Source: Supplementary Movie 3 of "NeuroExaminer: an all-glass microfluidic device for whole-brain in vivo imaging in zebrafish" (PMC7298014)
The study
The authors design and build a glass microfluidic chip that holds a live zebrafish larva for light-sheet microscopy. They make an open version, with a recess above the head, and a closed version, with glass above the head, and compare imaging in the two.

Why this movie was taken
It is a test recording in the open version. The larva is 6 days post fertilization, Tg(elavl3:H2B-GCaMP6s) in the crystal (low-pigment) background, briefly anaesthetised with mivacurium chloride before loading. No chemical stimulus is described for this recording. The calcium sensor GCaMP6s is in the nuclei of neurons (white, brighter when calcium rises). Single panel: each frame is a maximum intensity projection of 21 optical sections 10 µm apart, so depth is collapsed. 175 frames, about 3.48 s apart, for about 10 min; clock at lower right in min:s.ms. No scale bar in the frames shown; the recorded field is given as 735 × 735 µm, but whether the movie is cropped is not stated. Brain regions are not labelled in the frames shown.

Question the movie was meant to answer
What can be seen of neuronal calcium signals across the brain, and how well, over time in a larva held in the open chip?

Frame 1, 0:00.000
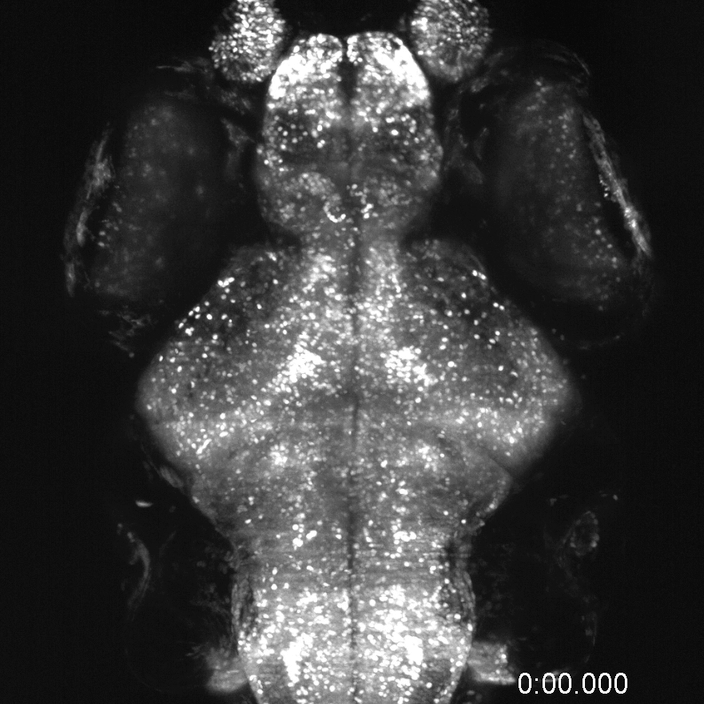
This is the brain of a 6-day-old zebrafish larva seen along its dorsoventral axis, with nearly all neurons carrying a calcium sensor in the nucleus. When a neuron fires, calcium enters through voltage-gated channels and spreads to the nucleus, where GCaMP6s binds it and brightens. This nuclear signal rises and decays over seconds, so sampling every 3.5 s can follow bursts of activity but not single spikes. Mivacurium blocks acetylcholine receptors at the neuromuscular junction; it should stop movement while leaving central circuits largely able to fire. With no stimulus described, the recording should mainly probe ongoing activity, although the light sheet itself may excite visual pathways.

From nose to tail, the paired olfactory organs lie ahead of the telencephalic lobes, followed by the probable habenular region, the broad midbrain with its optic tecta, then the cerebellum and hindbrain. The eyes flank the forebrain. Individual nuclei stand out across all these regions, with dense bright groups in the anterior telencephalon, midbrain and caudal hindbrain on both sides. The tissue is therefore well labelled and in place, but one projection cannot say who is firing: brightness also reflects sensor expression, cell packing, overlapping depths and illumination. Only changes over time will reveal activity.

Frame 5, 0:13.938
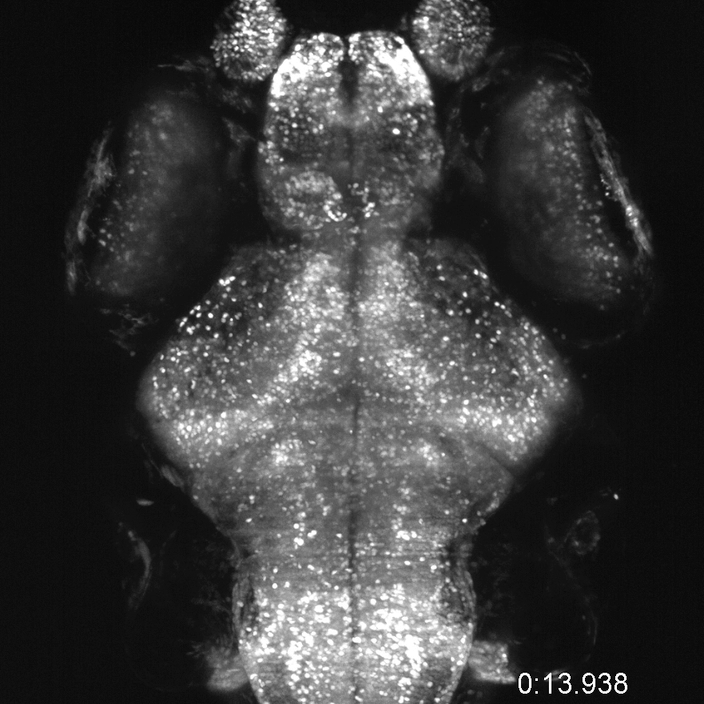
Visual pathways respond first while other midbrain and hindbrain groups quieten. In the first 3.5 s, neurons in the posterior and lateral tectum brighten on both sides; they peak by about 0:07 and are already slipping back by 0:14. The retinas climb more slowly and keep rising, to about 30% (left) and 40% (right) above their starting brightness by 0:14. The neuron-rich lobe beside the midline behind the telencephalon, probably the left habenula, brightens by about 10% within 10 s, its right counterpart only half as much. Meanwhile the paired medial midbrain clusters and scattered nuclei in the rostral hindbrain dim over several frames, as GCaMP6s would when firing drops and calcium is cleared. The caudal hindbrain stays bright.

Retina, tectum and left habenula changing together suggest a response to the light sheet's onset; in other larvae the onset of imaging light itself excites the dorsal left habenula (PMC5670518). That remains a guess, since the prior illumination is unknown, but a second larva filmed in the closed chip shows the same early rise in retinas and tectum. The fish moves less than 1 µm in depth here, so exchange of cells between the widely spaced sections is an unlikely cause.

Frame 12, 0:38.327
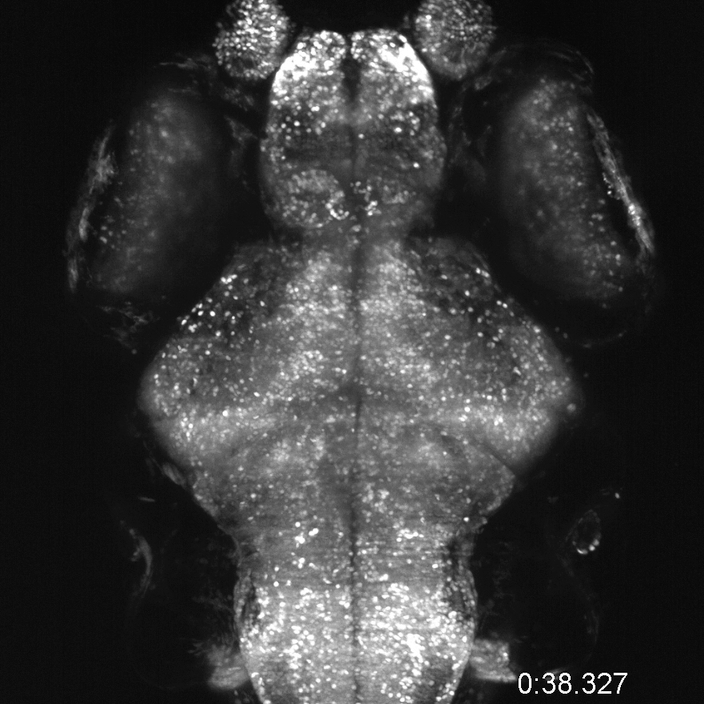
The tectal response is fading. Neurons in the posterior tectum, bright on both sides at first, dim step by step over about 20 s, and the probable left habenula weakens too. A bilateral decline this slow fits firing that falls off, with calcium then cleared from the nuclei. If light-sheet onset drove the rise, this would be adaptation to constant light, though the retinal nuclei do not clearly fade in parallel.

Farther back, neurons flare briefly. A group right of the midline in the cerebellar region and rostral hindbrain lights up from 0:31 and is still bright at 0:38, while a strip left of the midline slowly darkens. The right-hand group brightens through several neighbouring sections at once, as firing would make it do; cells exchanged by movement would fade from one section as they entered the next. The fish drifts slowly forward, and a ring of nuclei beside the hindbrain, probably in the right ear, sharpens, but depth changes by only about 1 µm, a tenth of the spacing between sections. One-sided change here is therefore more likely activity than tilt.

The caudal hindbrain and anterior telencephalon stay bright.

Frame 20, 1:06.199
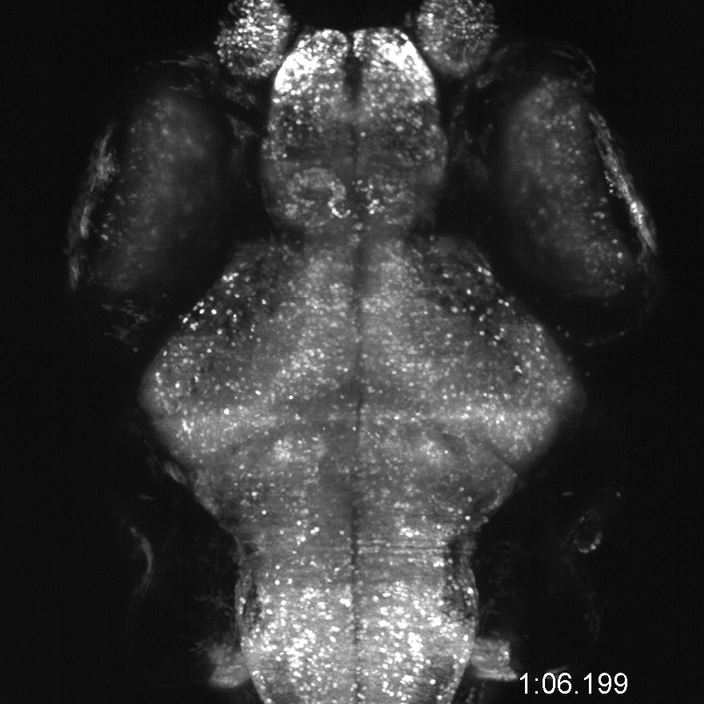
Neurons in the rostral hindbrain now show a burst-like pattern, while the tectum keeps quietening. A pair of nuclei left of the midline dims until about 0:49, brightens within one 3.5 s sample by 0:52, stays bright at 0:56, then fades by 1:06, with a weaker, similar change across the midline. The right-hand group that flared at 0:38 also goes dark by 0:52 and flares again around 0:59. A fast rise and slower decay fits firing followed by calcium clearance from the nuclei. These cells may be premotor neurons signalling a swim or turn attempt that paralysis hides, though nothing here records motor output.

Medial and posterior tectum and several posterior telencephalic nuclei are dimmer than at 0:38, consistent with continued adaptation. The probable left habenula fades mainly inside, leaving a rim of nuclei around a darker core, probably neuropil.

The fish keeps creeping forward, but its depth changes by less than 1 µm, too little to move cells between sections, so these rises and falls are mostly real changes in calcium.

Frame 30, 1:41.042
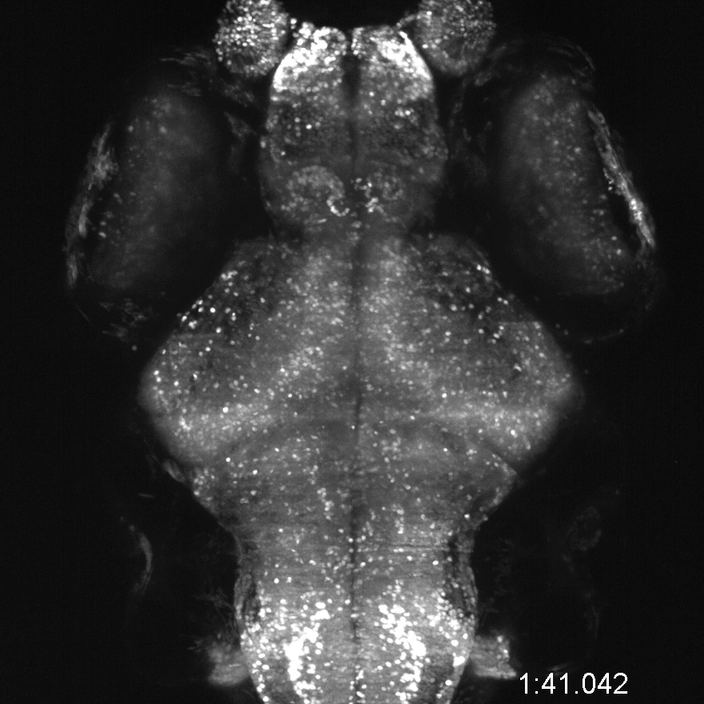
The hindbrain switches abruptly into a new firing pattern. Through 1:16 its paired nuclei merely fluctuate; at 1:20 the lateral caudal hindbrain and a row of nuclei left of the rostral midline begin to brighten, and by 1:23 two very bright lengthwise bands fill the caudal hindbrain, with other nuclei near the midline farther back and at the lateral cerebellar edges. The tissue between the bands dims from 1:23, so activity is redistributed as well as added. The rostral row then fades through 1:41, as calcium clearance would produce, although the bands stay bright. Such bilateral recruitment could reflect a strong swim or struggle attempt.

The bands and the row brighten together in neighbouring sections while the fish rises only 1 to 2 µm, so firing explains them better than exchange of cells. The paired clusters behind the tectum drop at the same step and keep fading in every section that holds them, so these neurons probably fall quiet. They are centred more than 100 µm below the top section and may lie beneath the cerebellum. A small sideways step accompanies the switch; incomplete paralysis could link attempt and movement, but this is a guess. New nuclei near the olfactory bulbs could be either firing or exchange. The tectum dims slightly further.

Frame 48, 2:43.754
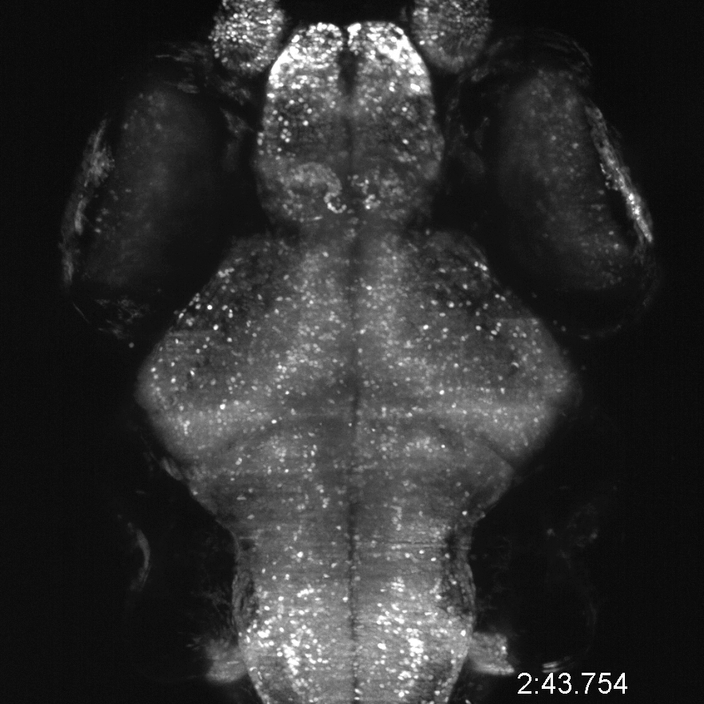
The hindbrain is returning toward a quieter pattern, slowly rather than in step. The caudal bands, still very bright at 1:41, stay strong past 2:12 and then thin out on both sides, leaving scattered nuclei by 2:43. H2B-GCaMP6s usually decays within seconds, so this persistence argues against slow calcium clearance after one brief burst. More likely these neurons kept firing and gradually stopped; the hindbrain moves only about 1 µm in depth over this time, too little to carry the bands out of the sampled sections.

Farther forward, the row left of the midline fades by about 2:02, while a small group on the right shows from about 2:12. Such turnover could be changing premotor activity. The paired clusters behind the tectum partly recover in the same sections where they faded, so they too are probably becoming active again.

More nuclei appear in the left telencephalon and the olfactory bulb region fills in, which could be activity or exchange of cells, since the forebrain has risen about 3 µm. The retinas now fade together with the tectum, by roughly a quarter since 0:38, consistent with adaptation to constant light or some bleaching.

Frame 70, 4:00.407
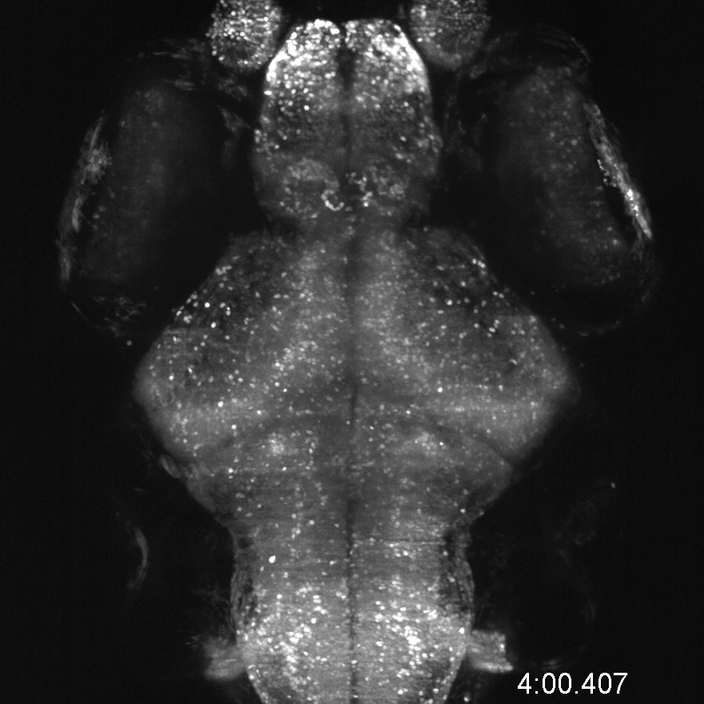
The telencephalon now shows shifting groups of active neurons while most of the brain holds a steady pattern. Bright nuclei in the left lobe dim by 2:57, nuclei on both sides are bright at 3:08, fewer stand out by 3:46, and a compact group farther forward on the left is bright at 4:00. Over the same period, nuclei in the nearby anterolateral tectum and around the left habenula keep nearly the same brightness and arrangement, and the forebrain moves less than 1 µm in depth. Ongoing firing by changing sets of pallial neurons is therefore much likelier than exchange of cells.

In the rostral hindbrain, one nucleus left of the midline is bright by 3:22 and remains so at 4:00, suggesting sustained firing, and a small group on the left flares briefly around 3:53. The paired clusters behind the tectum return by 2:57 and persist, probably through renewed activity, because the tissue hardly moves. The caudal hindbrain keeps many bright nuclei on both sides but stays well below its level at 1:23.

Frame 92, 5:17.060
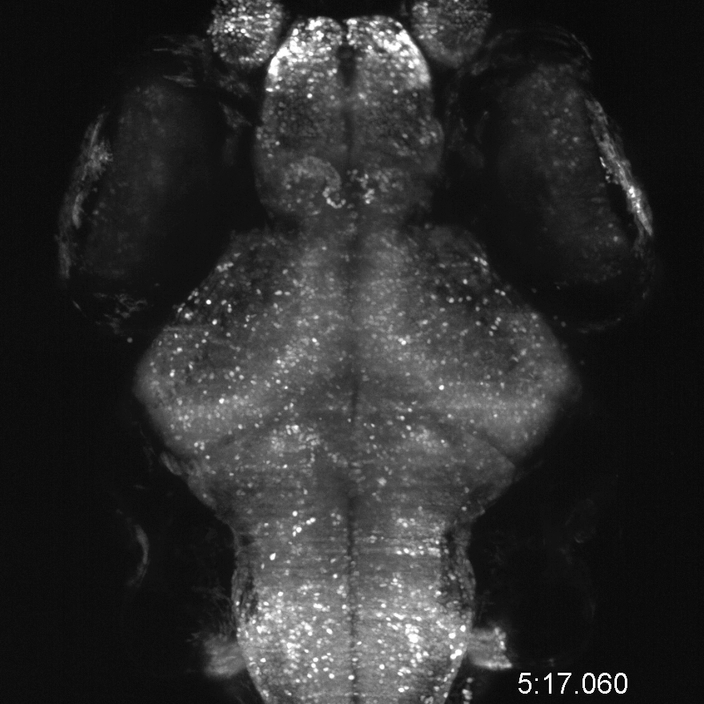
Neurons in the rostral hindbrain fire in recurring episodes, about every 30 s, whose two sides overlap more than they alternate. A group left of the midline flares from 4:17 to 4:28 with only a weak response on the right. Both sides light up by 4:49 to 4:52; the left then fades while the right stays bright to about 5:06. The left leads again at 5:13, with the right weaker at 5:17. These are probably premotor cells. In other larval zebrafish work, rostral hindbrain populations that bias turns and gaze are active on opposite sides in turn (PMC4841782, PMC5608914). Here the groups are often active together, with the right tending to outlast the left, so membership of that circuit is uncertain, and no motor output is recorded.

Pallial neurons also turn on and off repeatedly. Nuclei in roughly the same part of the left telencephalon are bright at 4:14, 4:38 and 5:03 and dimmer in between, while the habenular rim and anterolateral tectum hold their pattern. Such recurrence favours firing over exchange of cells. By 5:17 the left cluster behind the tectum resolves into different nuclei, either new firing or slight local movement.

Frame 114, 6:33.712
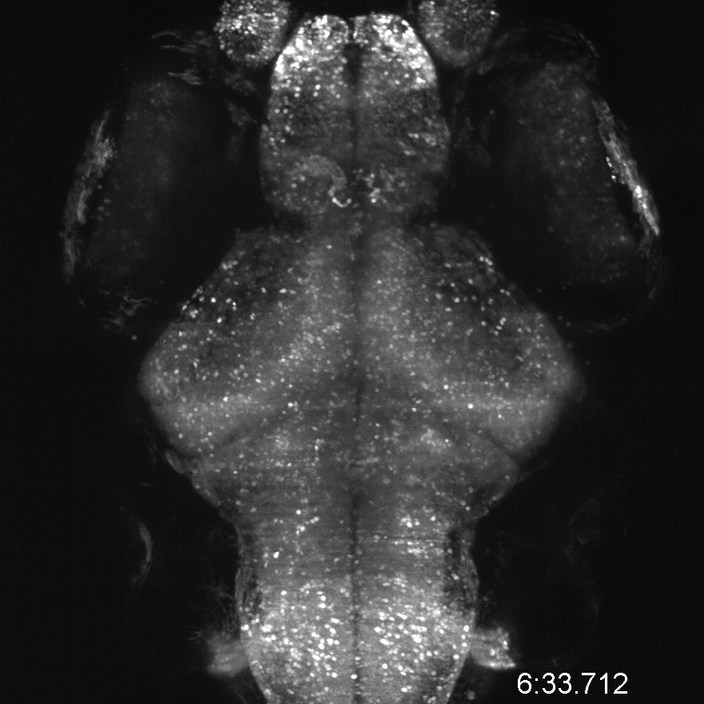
The rostral hindbrain groups on the two sides now rise and fall largely together. Both are active from 5:20 to 5:34 and dim by 5:55, and the left partly returns at 6:09. At 6:26 both flare within one sample after about 15 s of quiet, the left as strongly as at any time since 4:21, and they fade by 6:37. Shared premotor drive or arousal fits this better than alternating, turn-biasing activity. One nucleus just behind the left group stays bright throughout while its neighbours change, which favours changes in firing over loss of the whole region from the sampled sections.

At 5:41, as the left group dims, nuclei in the paired caudal hindbrain bands, beside the caudal midline and in the cerebellar region stand out, so activity may be passing between sets of cells.

The flare at 6:26 coincides with the largest sideways jump of the head so far, about 5 µm at the forebrain and less at the hindbrain, and caudal hindbrain nuclei stand out more strongly on both sides. Depth hardly changes at that moment. A swim attempt leaking past incomplete paralysis would explain both, though motor output is not recorded.

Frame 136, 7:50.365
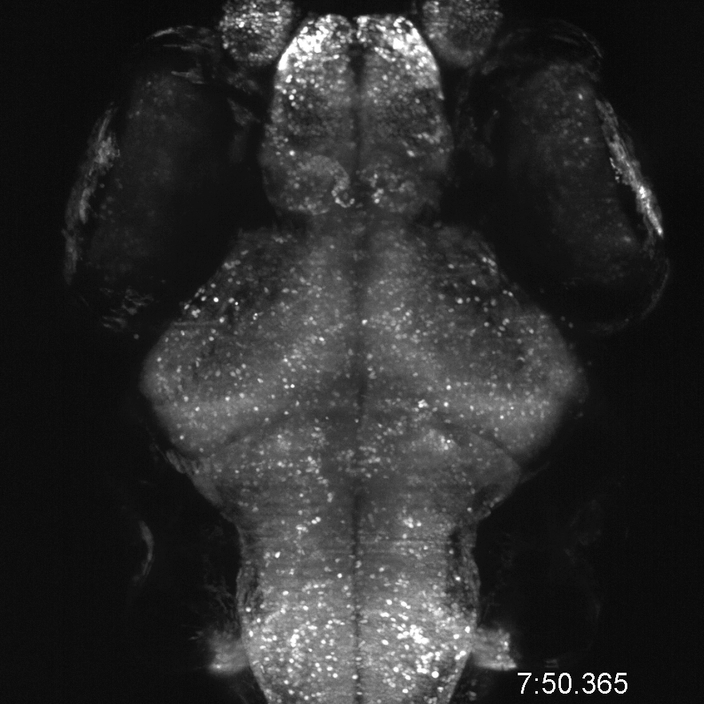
Pallial neurons keep firing in changing groups. In the left telencephalon, anterior and lateral nuclei are bright at 6:47, fewer stand out by 6:58, a small lateral group is bright at 7:12, and a compact group farther forward is bright at 7:50. Such turnover within 10 to 15 s is faster than the drift, so much of it is probably firing.

Rostral hindbrain groups keep flaring every 25 to 30 s, and the left tends to lead. The left is nearly dark at 6:47, active by 6:51 and fading at 6:58, when the right peaks. It flares again at 7:15, while the right stays bright until about 7:29, mostly in a compact pair. Both are active at 7:43. The two groups are thus coupled, but loosely and with a lag.

Slow movement now matters more. Since 6:33 the forebrain has risen about 7 µm, the tectum nearly 6 µm and the hindbrain about 3 µm, so the nose is tipping up, and the steady look of the anterolateral tectum does not rule out exchange of cells. By 7:50 the habenular rims resolve differently, and different caudal hindbrain nuclei are bright, densest on the right. Movement probably accounts for much of the habenular change; firing may explain more of the hindbrain.

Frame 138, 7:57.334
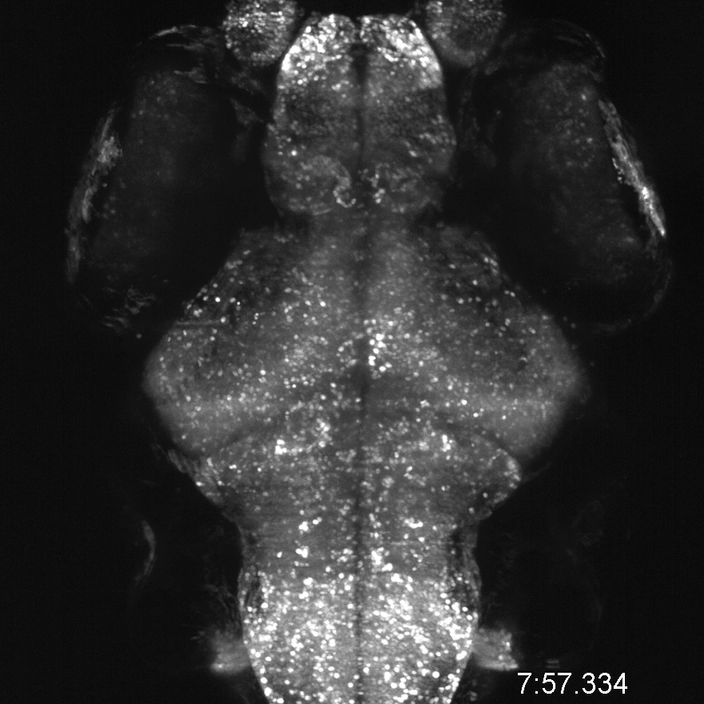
A hindbrain-wide burst is recruiting neurons on both sides within about 7 s, the broadest activation since 1:23. By 7:53, paired rostral hindbrain groups already active at 7:50 brighten in place, more nuclei join beside the midline just behind them, and cerebellar groups begin to light up. By 7:57 the caudal hindbrain is densely bright on both sides, the lateral cerebellar edges stand out, and a compact midbrain group appears mainly right of the midline. In the authors' section-by-section version of this recording, that group lies roughly 100 to 120 µm below the top section, so it is deep: probably tegmental, or the deepest part of the medial tectum.

The probable habenular rims and anterolateral tectal nuclei largely keep their pattern and depth changes by less than 1 µm, so calcium entry during firing explains this better than movement. The head does shift about 2 µm sideways. Recruitment of the caudal bands and cerebellar edges again, as at 1:23, strengthens the firing interpretation of that event too. A strong swim or struggle attempt, with cerebellar involvement, is probable, but motor output is not recorded.

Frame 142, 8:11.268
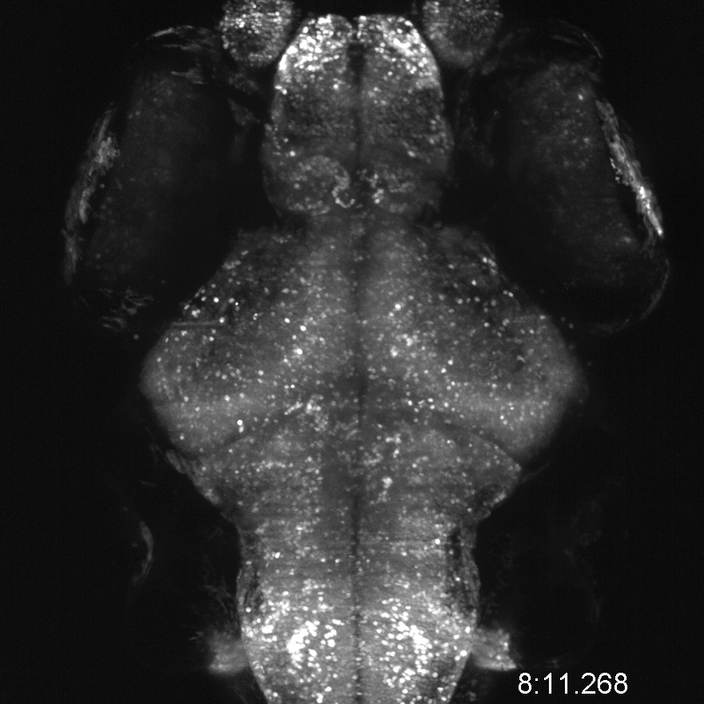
The hindbrain-wide burst is ending, and a different set of neurons outlasts it. Activity is still high at 8:00, with the cerebellar edges and midbrain group bright. From 8:04 the deep midbrain group falls to about half its brightness with each 3.5 s sample and is gone by 8:11, and the left rostral hindbrain nuclei fade over similar steps. This fall happens in place, in the same optical sections, while the brain moves less than 1 µm in depth, so it reports firing that stops and calcium that clears within a few seconds.

Groups beside the cerebellar midline, near the tectal border, peak only at 8:04 and then fade through 8:11. They also brighten in several sections at once, so they are probably neurons recruited as the attempt ends and not cells brought in by a tilt. The dark strip left of the midline shows again as its neighbours dim.

In the caudal hindbrain, paired bands stay very bright as surrounding nuclei dim, in much the same places as the bands at 1:23. They are probably still firing, and may mark the end of an attempt. The head springs about 2.5 µm sideways at 8:07, after the burst.

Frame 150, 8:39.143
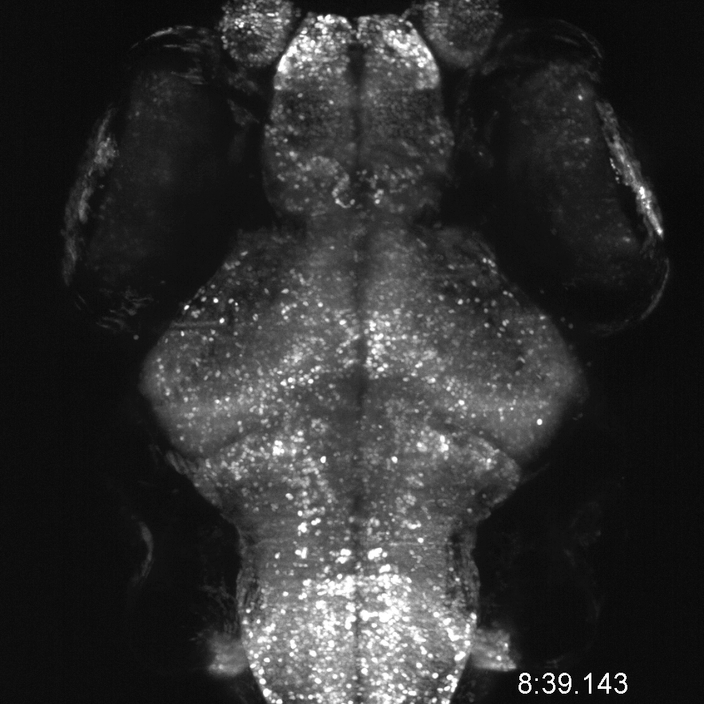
A second hindbrain-wide burst begins about 40 s after the last, and this one builds in stages. First the earlier burst finishes: the medial caudal groups and the nuclei beside the cerebellar midline dim through 8:28, while small rostral hindbrain groups fire briefly, left at 8:21 and both sides at 8:25. By 8:35 the left group is active again and paired clusters light up beside the midline at the front of the caudal hindbrain. At 8:39 those clusters are brighter in the same places, joined by the caudal hindbrain, both sides of the cerebellum and medial midbrain or tectal neurons.

In-place brightening, with the brain outline and habenular rims steady, favours firing, probably a swim or struggle command spreading forward to cerebellum and midbrain. The midbrain cells lie at about the same depth as in the previous burst, so they probably belong to this activity. The brain moves less than 1 µm in depth as the burst builds, which leaves little room for exchange of cells.

